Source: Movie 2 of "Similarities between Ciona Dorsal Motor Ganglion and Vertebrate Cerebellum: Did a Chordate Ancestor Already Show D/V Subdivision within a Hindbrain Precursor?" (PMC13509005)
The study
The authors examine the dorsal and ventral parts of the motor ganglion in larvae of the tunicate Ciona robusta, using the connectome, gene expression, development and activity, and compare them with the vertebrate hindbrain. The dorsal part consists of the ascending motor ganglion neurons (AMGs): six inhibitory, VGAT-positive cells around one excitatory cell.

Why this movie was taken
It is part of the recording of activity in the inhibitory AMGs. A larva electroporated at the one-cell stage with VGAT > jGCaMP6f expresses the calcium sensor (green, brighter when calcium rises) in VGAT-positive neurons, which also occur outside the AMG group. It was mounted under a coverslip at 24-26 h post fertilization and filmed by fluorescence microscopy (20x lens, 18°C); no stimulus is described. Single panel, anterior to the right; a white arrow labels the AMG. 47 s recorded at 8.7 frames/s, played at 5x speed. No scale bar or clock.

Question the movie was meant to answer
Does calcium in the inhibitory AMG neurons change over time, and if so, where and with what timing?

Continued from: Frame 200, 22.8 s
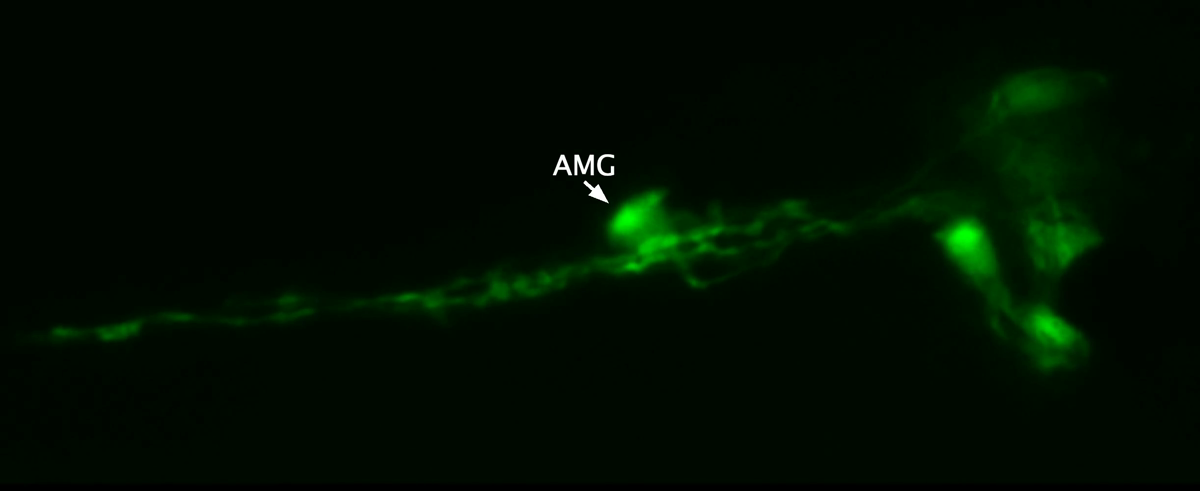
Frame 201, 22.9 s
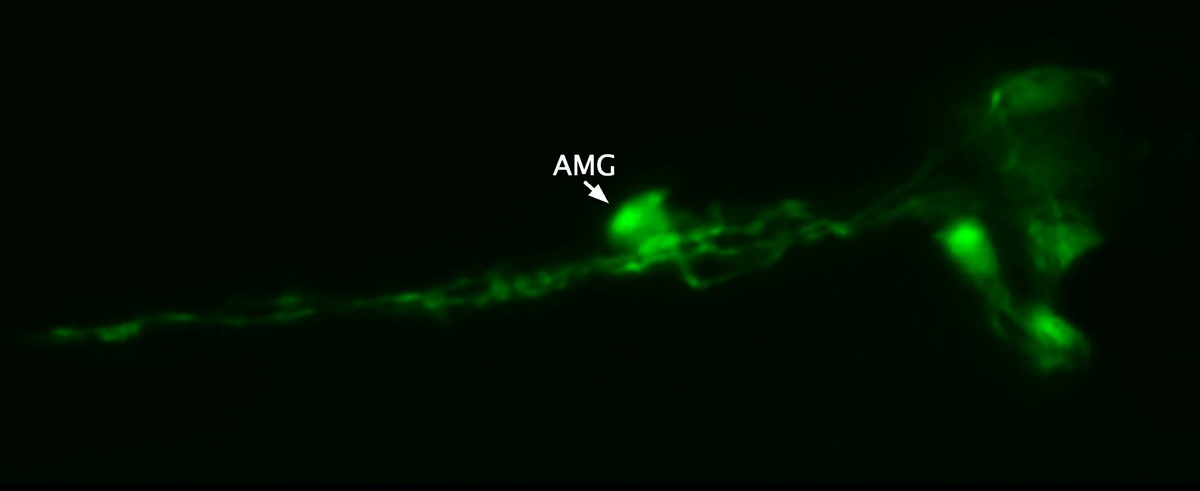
The AMG fires again about 4.4 s after the second burst of its pair, ending the silence. Within one frame, about 0.1 s, calcium rises in the dimmer AMG soma, the neurite leaving its base, the loop and its anterior continuation. The fibre to the dorsal brain structure and the spot where it arrives brighten in the same frame, so the signal again crosses the whole pathway electrically, too fast for calcium to diffuse. The upper strand beside the loop, the tailward neurites and the two bright brain-region somata change little, so the same selective set is recruited.

The pauses after the two pairs, 3.9 and 4.4 s, are similar but not equal, and the pause after the opening cluster was about 4.5 s. That could reflect a recovery period in the AMG or fluctuating input. Grouping now makes a testable prediction: another burst within about 2 s. If none follows, single bursts belong to this cell's repertoire too.

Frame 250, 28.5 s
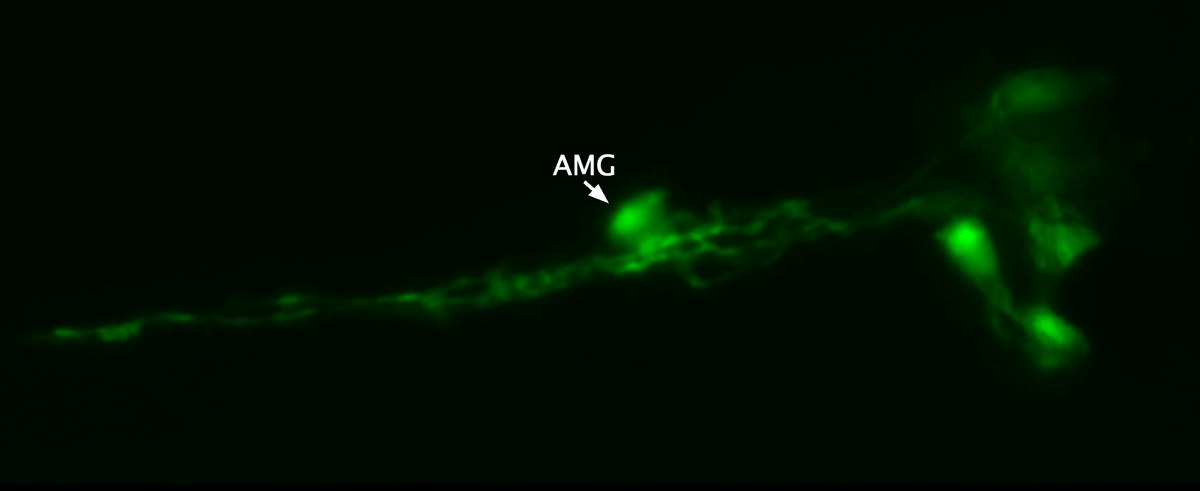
The AMG clears its calcium after a single burst and stays silent for about 5.6 s, so the second burst that grouping predicted did not come. The loop, the dimmer soma and the arrival spot at the dorsal brain structure lose about half of their rise within 0.5-0.7 s and then sink together to 28.5 s without any shared rebound. Even the smallest earlier firings produced a step in all these places, so a missed burst is unlikely. Single bursts therefore belong to this cell's behaviour, beside the closely spaced ones.

This silence already outlasts the pauses after both pairs, which weakens the idea that a pair causes a longer recovery. Fluctuating input or intrinsic excitability could set the timing instead.

The bright core of the AMG soma fades by about a tenth in the last 2 s with no matching change in the loop. A slow focus drift could produce this, so I would not read it as calcium leaving. The two bright brain-region somata show no steps.

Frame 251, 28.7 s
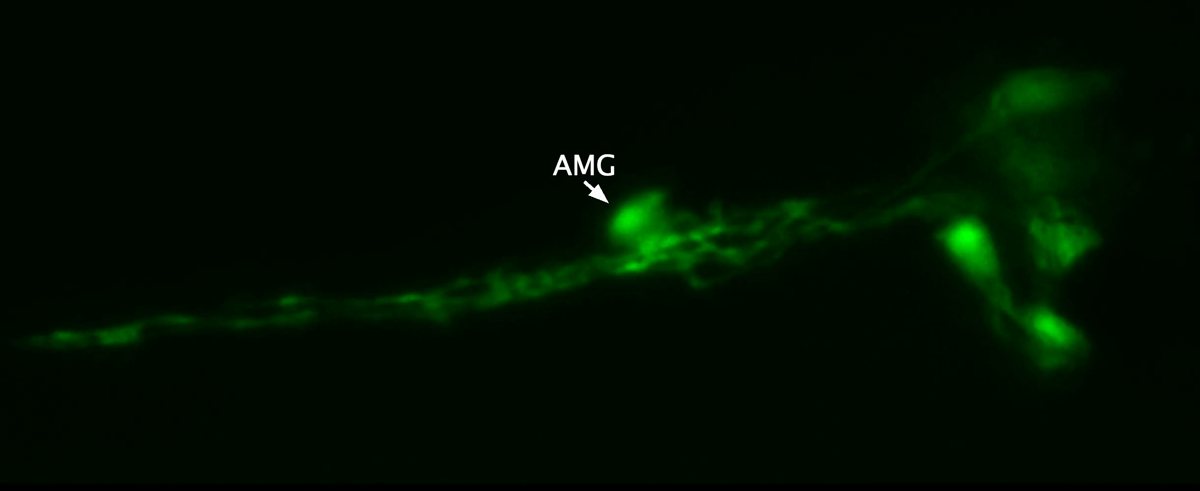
A different VGAT-positive neuron fires here, while the labelled AMG stays silent. Within one frame, about 0.1 s, calcium rises along a long neurite that runs from the tail through the ventral neuropil of the motor ganglion, along the upper strand that the AMG's bursts leave almost unchanged, and on by a fibre to the body of the dorsal brain structure. The tailward neurites gain about 25% in total light along their length. Tail shifts of similar size elsewhere in this recording leave that total nearly unchanged, so this is calcium entry, not the tail sliding or refocusing. The apparent ventral shift arises because the active neurite lies on the ventral side of the bundle.

The dimmer AMG soma does not rise, the loop gains only slightly, probably from light of neighbouring fibres, and the arrival spot changes little. So the AMG and this neuron are separate, although their processes run side by side and meet at the same brain structure.

The brightening body is probably the soma of an eminens cell, a VGAT-positive neuron of the dorsal brain that, like the AMGs, is a primary relay for peripheral sensory input (PMC6499539, PMC11419600). Its identity is inferred from position alone.

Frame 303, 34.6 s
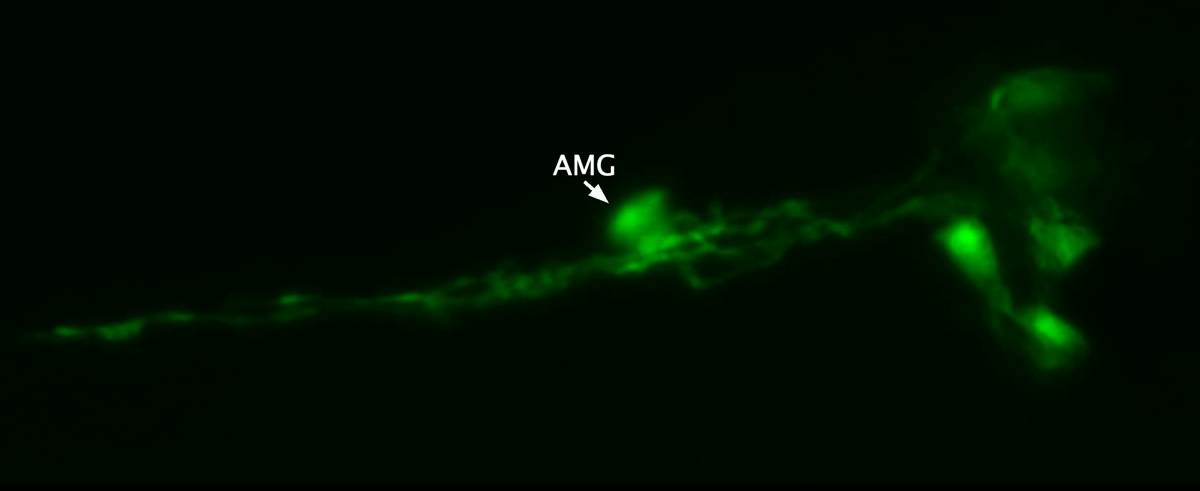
The AMG ends its long silence with a small burst at 33.2 s and a larger one at 34.5 s. Each time calcium rises within one frame in the dimmer soma, the loop and its anterior continuation, the fibre, and the arrival spot and rim at the dorsal brain structure. The two bright brain-region somata and the tailward neurites show no comparable steps. The bursts are about 1.3 s apart, so this is another close pair, and here the second member is the larger.

Before that, the other VGAT neuron's transient at 28.7 s ends. Its neurites lose most of their extra signal within about half a second, while the body at the dorsal brain structure peaks 0.2-0.3 s after the neurites and takes 1-2 s to fade. A soma that peaks and clears later than its thin processes is what slower filling of a larger volume would give. No AMG burst follows for 4.6 s, so this neuron's firing does not promptly excite the AMG; whether it inhibits it cannot be judged from one event.

The AMG's silence from 22.9 to 33.2 s lasted about 10 s, the longest yet. Such variability fits fluctuating input or excitability better than a regular pacemaker.

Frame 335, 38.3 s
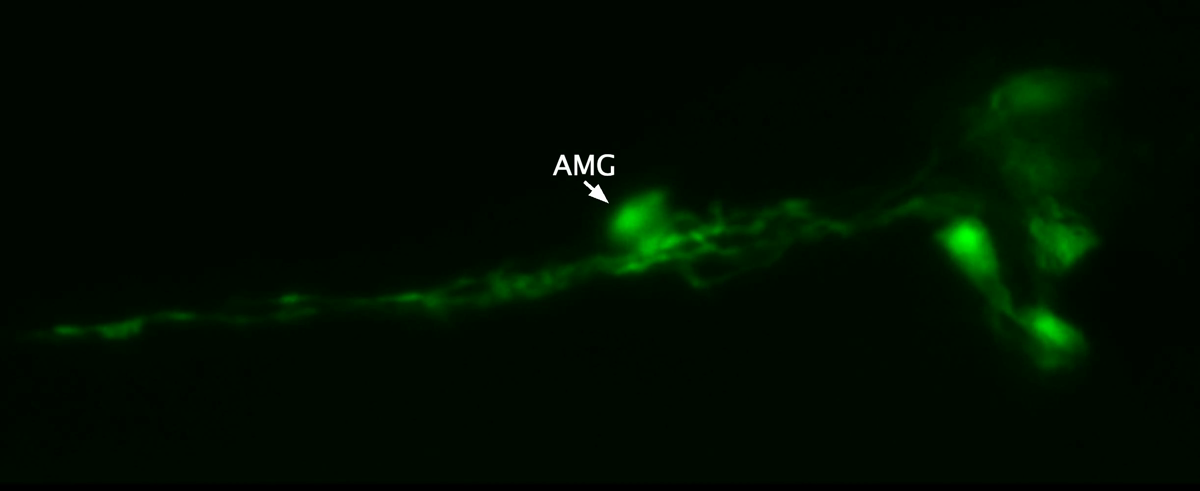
The AMG goes quiet after its close pair of bursts, and its calcium is cleared over the next 3.7 s with no clear new entry. The dimmer soma, the loop with its anterior continuation and the spot where the fibre meets the dorsal brain structure fall together. Nearly all of the last burst's extra signal is gone by about 36 s, leaving the bright core of the soma distinct again. The levels then stay flat to 38.3 s.

A long rest beforehand was therefore followed by a pair, and the decay was no slower than after other bursts. The cell still clears calcium normally, and the 10 s silence more likely reflects a lack of triggering input or low excitability than lingering calcium. The present pause is already close to the 3.9 and 4.4 s pauses that followed the earlier pairs.

The other VGAT neuron that fired at 28.7 s shows no new transient, and the two bright brain-region somata stay nearly level.

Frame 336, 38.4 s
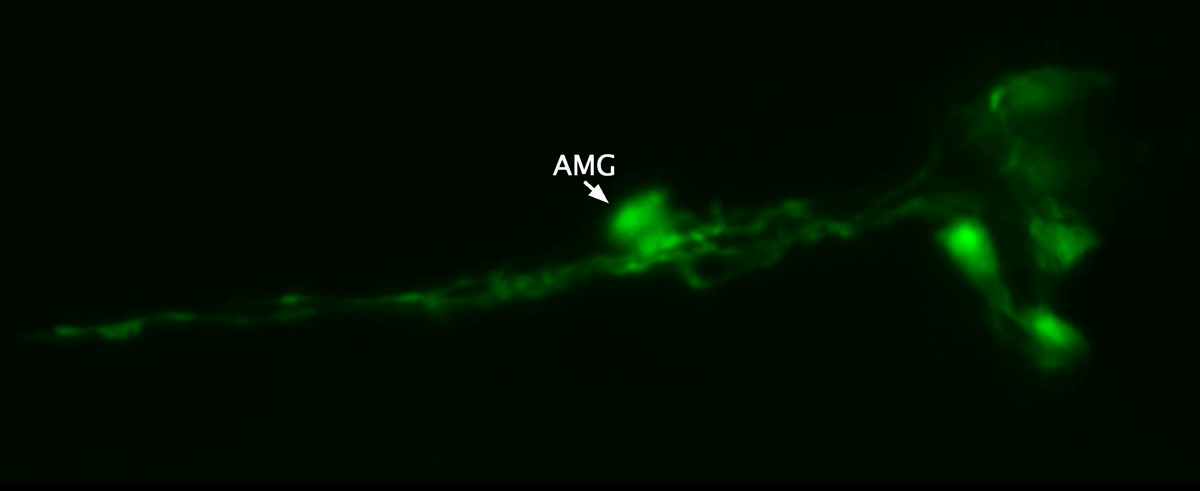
The AMG fires again after about 3.9 s of quiet, and the same pathway is recruited. Within one frame, about 0.1 s, calcium rises in the dimmer soma and the neurite at its base, in both ends of the loop and its anterior continuation, and in the fibre to the dorsal brain structure. The spot where that fibre arrives and the short descending branch light up with them. The tailward neurites do not brighten, so the other VGAT neuron that fired at 28.7 s is not taking part.

The arrival spot gains about 70% while the soma gains about 30%, probably because calcium builds up faster in small processes and because steady light from the bright core overlies the soma; it need not mean that firing starts in the brain.

This gap matches the pauses after the earlier pairs, 3.9 and 4.4 s. The AMG's intervals now fall into short ones of about 0.8-1.8 s, several near 4 s and one of about 10 s. Grouped firing followed by a recovery of some 4 s would produce this, with variable input advancing or delaying it, but the sample is small. The upper strand and two bright brain-region somata barely change.

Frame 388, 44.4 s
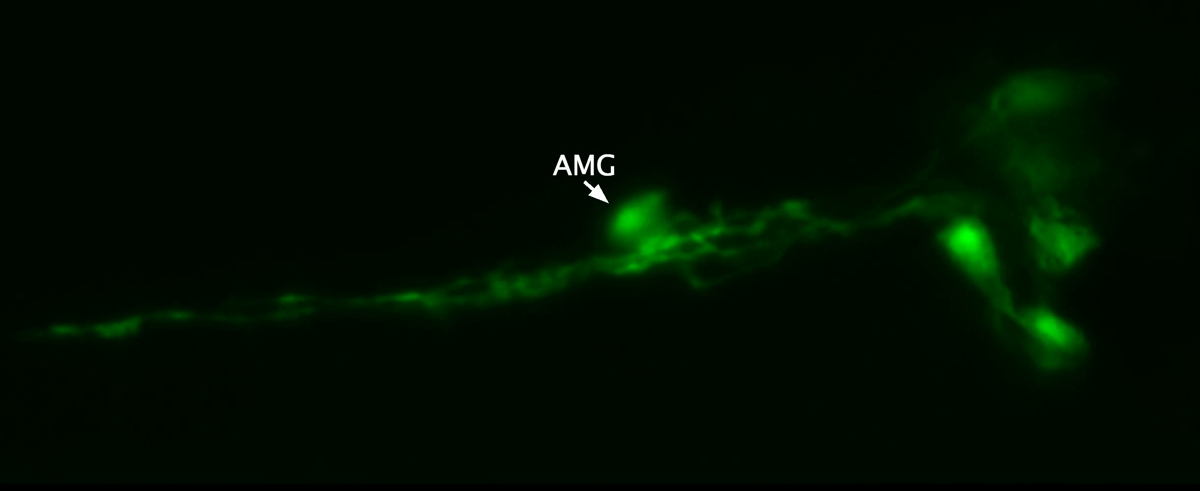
The AMG fires only once here: it clears its calcium and then stays quiet for about 6 s, past the point where a 4 s interval would have brought another burst. A pause near 4 s is therefore not obligatory. The sequence does resemble the earlier one, in which the pair at 17.0 and 18.5 s was followed by a single burst at 22.9 s and then a long silence; two examples cannot show whether that is a rule. Irregular firing, set by fluctuating input or excitability, remains the simpler account.

The dimmer soma, loop, anterior continuation and arrival spot at the dorsal brain structure lose about half of their extra signal within half a second and most of it by 39.8 s, and they stay flat after about 41 s. Between about 40.5 and 42.5 s the upper strand and parts of the tailward neurites become slowly brighter and sharper. The bundle changes position slightly at the same time, so a focus shift is more likely than calcium entry.

If calcium drives transmitter release at the brain processes, that inhibition would again be a brief pulse.

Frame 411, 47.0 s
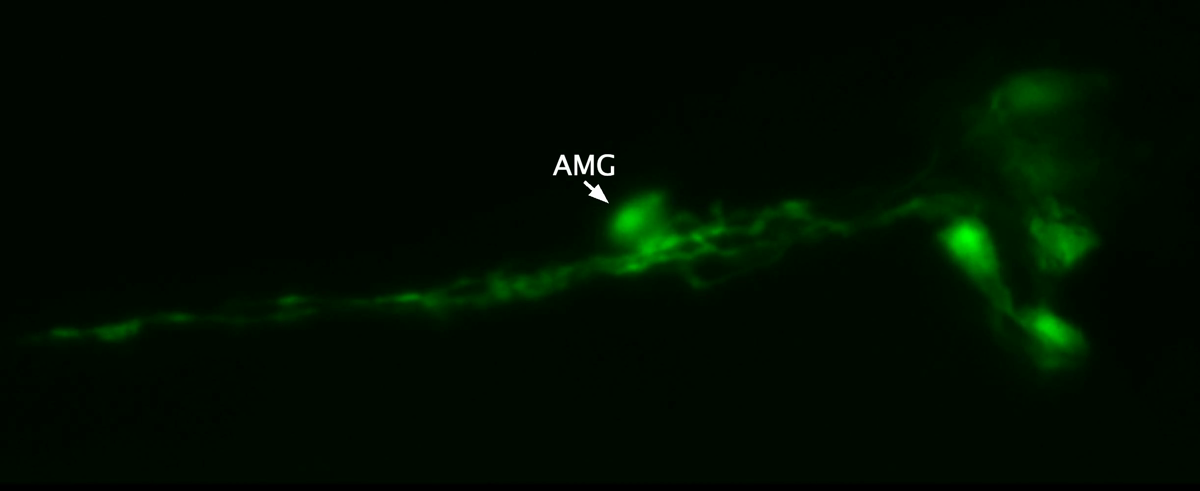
The AMG stays silent to the end of the recording, so its last pause is at least 8.6 s, second only to the roughly 10 s silence before 33.2 s. The dimmer soma, loop and fibre to the dorsal brain structure hold near their resting level, and the arrival spot does not light up. The tailward neurites wobble slightly without brightening, so a tiny tail movement is more likely than calcium entry.

Over 47 s the AMG showed about fourteen calcium rises, two or three of them small, at intervals from about 0.8 to 10 s. Six came in the first 7 s, and later ones came as three close pairs and two single bursts. Most rises took one frame and lost half their height within about half a second, along the same path from the soma to processes in the brain. That fits one ascending inhibitory neuron driven by irregular input or by fluctuating excitability, though coupled cells remain possible. A second VGAT-positive neuron, running from the tail to the dorsal brain, fired once at 28.7 s without the AMG, and the two bright brain-region somata never clearly joined in. What triggers the AMG, and whether it affects swimming, cannot be read from this movie.

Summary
VGAT-positive AMG neurons are inhibitory cells of the dorsal motor ganglion. When one fires, calcium enters and jGCaMP6f brightens. Without a described stimulus, calcium in the labelled AMG rose about fourteen times. A cluster at about 0.5, 1.2, 2.8, 4.5-4.8, 5.6 and 6.8 s was followed by bursts at 11.3, 13.1, 17.0, 18.5, 22.9, 33.2, 34.5 and 38.4 s; those at 2.8 and 5.6 s were small. Each time the dimmer part of the soma, the looping neurite, its anterior continuation and processes at the dorsal brain structure rose together, often within one frame (about 0.1 s). Such speed requires electrical spread and is most simply explained by one ascending neuron, though coupled cells remain possible. Calcium lost half its rise in about half a second and the rest over seconds, at a similar rate in the dimmer soma and the processes. Intervals were mostly 0.8-1.8 s or about 4 s, with silences of about 10 s before 33.2 s and at least 8.6 s at the end. At 28.7 s a different VGAT-positive neuron fired, along a path from the tail to the dorsal brain, without the AMG. The two bright brain-region somata only faded slowly, by about 15%.

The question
Yes, calcium changes over time in at least one inhibitory AMG neuron, as brief transients that tend to come in groups. Comparing the quiet cell at 11.2 s with 18.5 s shows where: the dimmer soma, the loop and the fibre reaching the dorsal brain structure. The paired frames 11.2/11.3 s, 16.9/17.0 s and 22.8/22.9 s show the onset most sharply.

The movie answers only partly. Change, location and timing are clear for this one active cell or coupled set. How many of the six inhibitory AMGs carry the sensor, whether they fire together, what triggers them and whether swimming changes are not shown. The early cluster could be a response to the excitation light, because there is no earlier baseline. It is one larva.

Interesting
1. The bright core of the AMG soma changes much less than the material beside it. Some of its pixels clip in the strongest bursts, but the contrast persists in later bursts with no clipping, so the camera is not the whole explanation. Two AMG cells may overlap, only one of them active; a core rich in sensor near its own saturation is the alternative. Moderate confidence. Confocal calcium imaging with a nuclear marker would separate them.

2. The AMG's active processes end at the dorsal brain structure, at an arrival spot with a rim and a short descending branch. The AMG may send brief inhibitory pulses there. Fairly sure of the shared timing, less of the continuity or release. Single-cell labelling, comparison with the connectome and a presynaptic marker would test continuity and terminals; recording brain targets while activating the AMG would test inhibition.

3. The body that lights up at 28.7 s lies where the AMG processes end. It is probably an eminens cell, a VGAT-positive dorsal brain neuron that also relays peripheral input (PMC6499539, PMC11419600). The AMG may contact it, so that two inhibitory relays interact. Sure of the separate firing, low confidence in identity and contact, from one event. Recording both cells for longer, with an eminens marker and while activating each in turn, would test this.

